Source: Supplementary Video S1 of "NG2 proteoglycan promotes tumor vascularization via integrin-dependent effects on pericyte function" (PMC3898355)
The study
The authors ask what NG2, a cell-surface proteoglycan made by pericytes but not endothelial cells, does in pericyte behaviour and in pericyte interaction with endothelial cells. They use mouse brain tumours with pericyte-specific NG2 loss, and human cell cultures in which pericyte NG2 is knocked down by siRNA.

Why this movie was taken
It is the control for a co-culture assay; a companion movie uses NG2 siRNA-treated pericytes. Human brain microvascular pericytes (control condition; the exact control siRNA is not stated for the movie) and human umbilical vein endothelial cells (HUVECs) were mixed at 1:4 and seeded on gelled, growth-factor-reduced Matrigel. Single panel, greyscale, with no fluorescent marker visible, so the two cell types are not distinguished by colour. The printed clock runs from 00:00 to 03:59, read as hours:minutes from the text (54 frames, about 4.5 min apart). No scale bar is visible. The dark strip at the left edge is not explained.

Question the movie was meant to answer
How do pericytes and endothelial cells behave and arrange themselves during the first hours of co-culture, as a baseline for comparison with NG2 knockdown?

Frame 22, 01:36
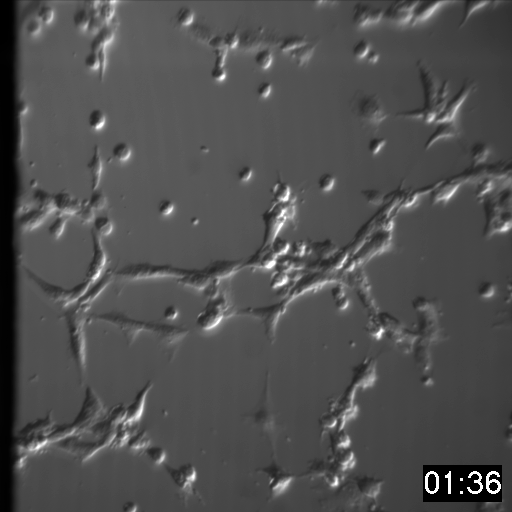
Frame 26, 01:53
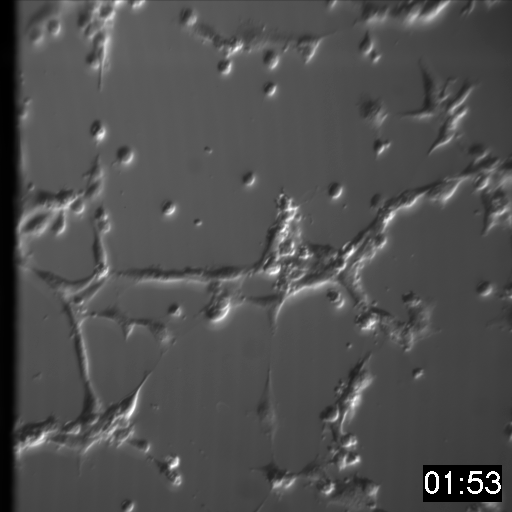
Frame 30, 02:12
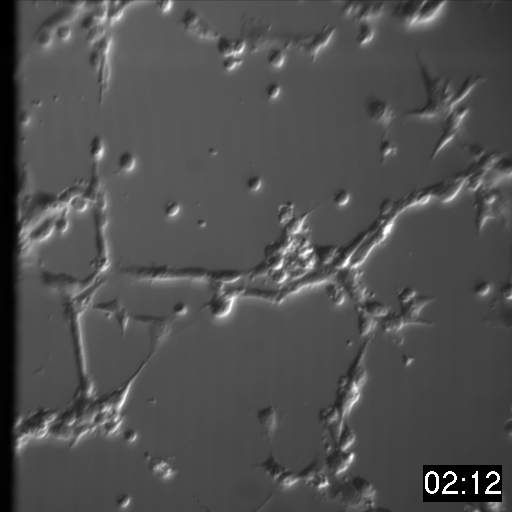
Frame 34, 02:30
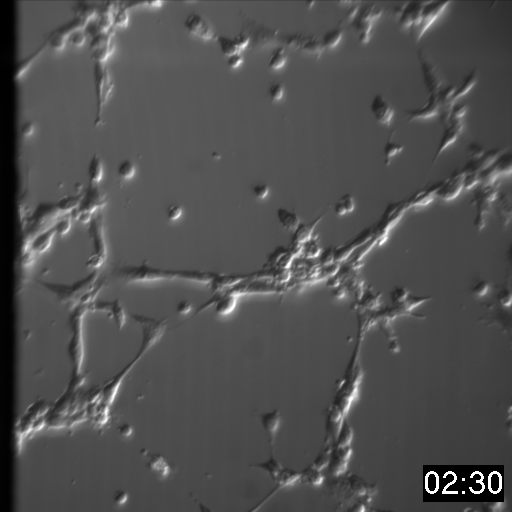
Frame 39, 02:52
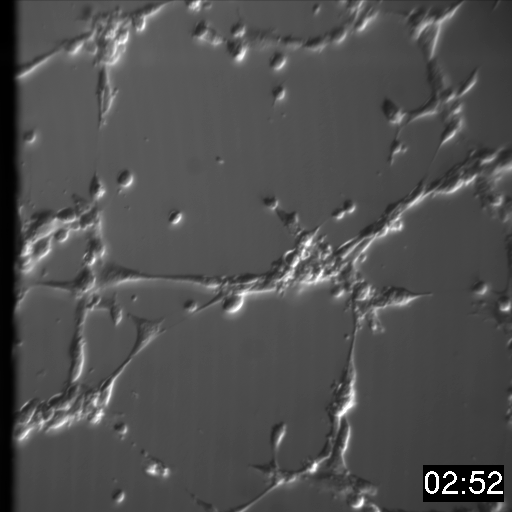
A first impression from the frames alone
A round cell splits along the axis of a filament that already pointed at it. Seen: a faint filament from the clump's apex points toward a never-spread round cell by about frames 26-30. The cell then lengthens, becomes two bodies by 02:25, and the bodies separate in line with the filament; the nearer one later moves in along it. Established: in other cultured cells, retraction fibres and adhesion geometry can orient the mitotic spindle. Inference: a single tether from a neighbouring network may bias division so that one daughter is delivered to the cords. This is one event, and division is itself inferred because no chromosomes are visible.

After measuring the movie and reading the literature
Thread-linked round cell divides; both daughters join network
In one cell of one movie, a lone round cell that seems joined by a faint thread to a nearby clump splits in two roughly along the thread and both halves end up in the growing network, but nothing measured shows that the thread steered or pulled the division.

The tests that would show a thread steering division cannot be run on this movie: there is no DNA label, no cut thread, and only one tethered division in two movies. The one test of pulling that could be run, comparing the cell's motion with its surroundings, went against it. So the event is real and its proposed cause is undecided.

Cells on soft basement-membrane gel gather into cords. One round cell stays alone above the central clump for over two hours. I tracked it as a single body from frame 12 to 31, and nothing joins it. At frames 32-34 it lengthens and pinches; by frame 42 two near-equal bodies stand clearly apart. Division is the likely meaning, inferred from shape.

A faint line runs from the clump's apex to the cell in frames 28-32, with a spur pointing that way from about frames 19-24. It is straight within a pixel and clears one control sector, but not a second one in frames 28-31. I accept it as probable; attachment is unproven.

The thread lies at 11-33 degrees and the first split at 21-41, depending on method. The mismatch is therefore about 0 to 30 degrees, and a match within 15-20 arises by chance in roughly one division in five. The axis shows no consistent tightening afterwards, and I withdraw that claim. The cell moved about 2.9 pixels per frame before the thread was clear and 2.8 afterwards, down and to the right, while the thread leads down and to the left. Four round reference objects moved far less downwards, so something local carried this cell early; gel drag towards the network is a candidate, not measured directly.

The outcome differs from the first reader's: both daughters join. The nearer enters the clump, the farther spreads onto the right-hand cord, and a thin arc persists between them.

The companion movie has no tethered division and one untethered two-lobed cell that merges again. It recalls stalled cytokinesis in poorly anchored fibroblasts, but is one cell under another treatment.

The source paper prints unmarked small stills of this field (Fig. 5) and measures mitosis only in pericyte cultures (Fig. 3). Tethers orienting division are known as retraction fibres, with contrary evidence, and tethers placing sisters are known in gut organoids. What remains new is the setting, in one cell.

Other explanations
These bear on the cause of alignment and can overlap.

1. Chance alignment of an ordinary division: about 45%. For: n = 1, odds about one in five, wide angle error. Against: nothing decisive.

2. Axis set by gel strain or old adhesions: about 25%. For: the cell moved more towards the network than four round references did (frames 12-19, downward: 19 px against -4 to +3), and before the thread was clear. Against: references are farther away, a fifth track was unreliable (correlation 0.27), local strain itself was not resolved, and the cell never visibly spread.

3. Two overlapping cells parting: about 4%. Against: single outline for 20 tracked frames, no arrival.

4. Blebbing or death: about 6%. For: the companion-movie cell becomes lobed and merges. Against: here both bodies spread and join cords.

5. Thread is an optical or gel-wrinkle effect, or ends in another plane: about 15%. For: no contrast advantage over the second control sector in frames 28-31; DIC favours lines in this diagonal. Against: straight, continuous and moving with apex and cell over several frames.

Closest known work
Nearest opened: PMC12193269: retraction fibres act as cortical tethers guiding the spindle along the main force direction (citing Thery and Fink). Same: tether and division along it. Differs: fibres to the substrate of a spread cell. Left as new: only the setting, a thread from a neighbouring vascular clump to an unspread cell, n = 1.

PMC5702049 (opened): asymmetric basal tethers help separate and place sisters in gut organoids; nearest to the delivery idea.

PMC7521479 (opened): says retraction fibres are thought to orient spindles, but found spindle movement apparently not influenced by them.

PMC4580422 (opened): division orientation in HUVEC sprouts unchanged by LGN knockdown; cell shape suggested as a constraint.

PMC6702736 (opened) and PMC4571092 (opened): fibroblasts stall or regress in cytokinesis when detached or on soft gel; relevant to the companion-movie event.

PMC7533553 (opened): review of spindle orientation in vessels; passages read show no such case.

Abstract only: PMC5216124 (E-cadherin contact orients division); PMC7614879 (Ras severs retraction fibres).

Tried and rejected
My earlier claim that alignment is loose at cleavage and tightens afterwards is withdrawn: bright-lobe angles show no trend and late thread fits are unreliable. The claim that the thread beats its control holds for one control sector but not the other in frames 28-31. Two automatic tracks failed in a neighbouring clump and were reseeded. Ellipse angles were dropped because round cells gave false axes of about 40-60 deg. An unsmoothed ray scan did not isolate the thread before frame 28. Eight seeded positions per movie and whole-field views of frames 20, 30 and 40 showed no second clear division in the control; this is not exhaustive, as one seed lay in a clump and some cells were off-centre. Scale bar not used.

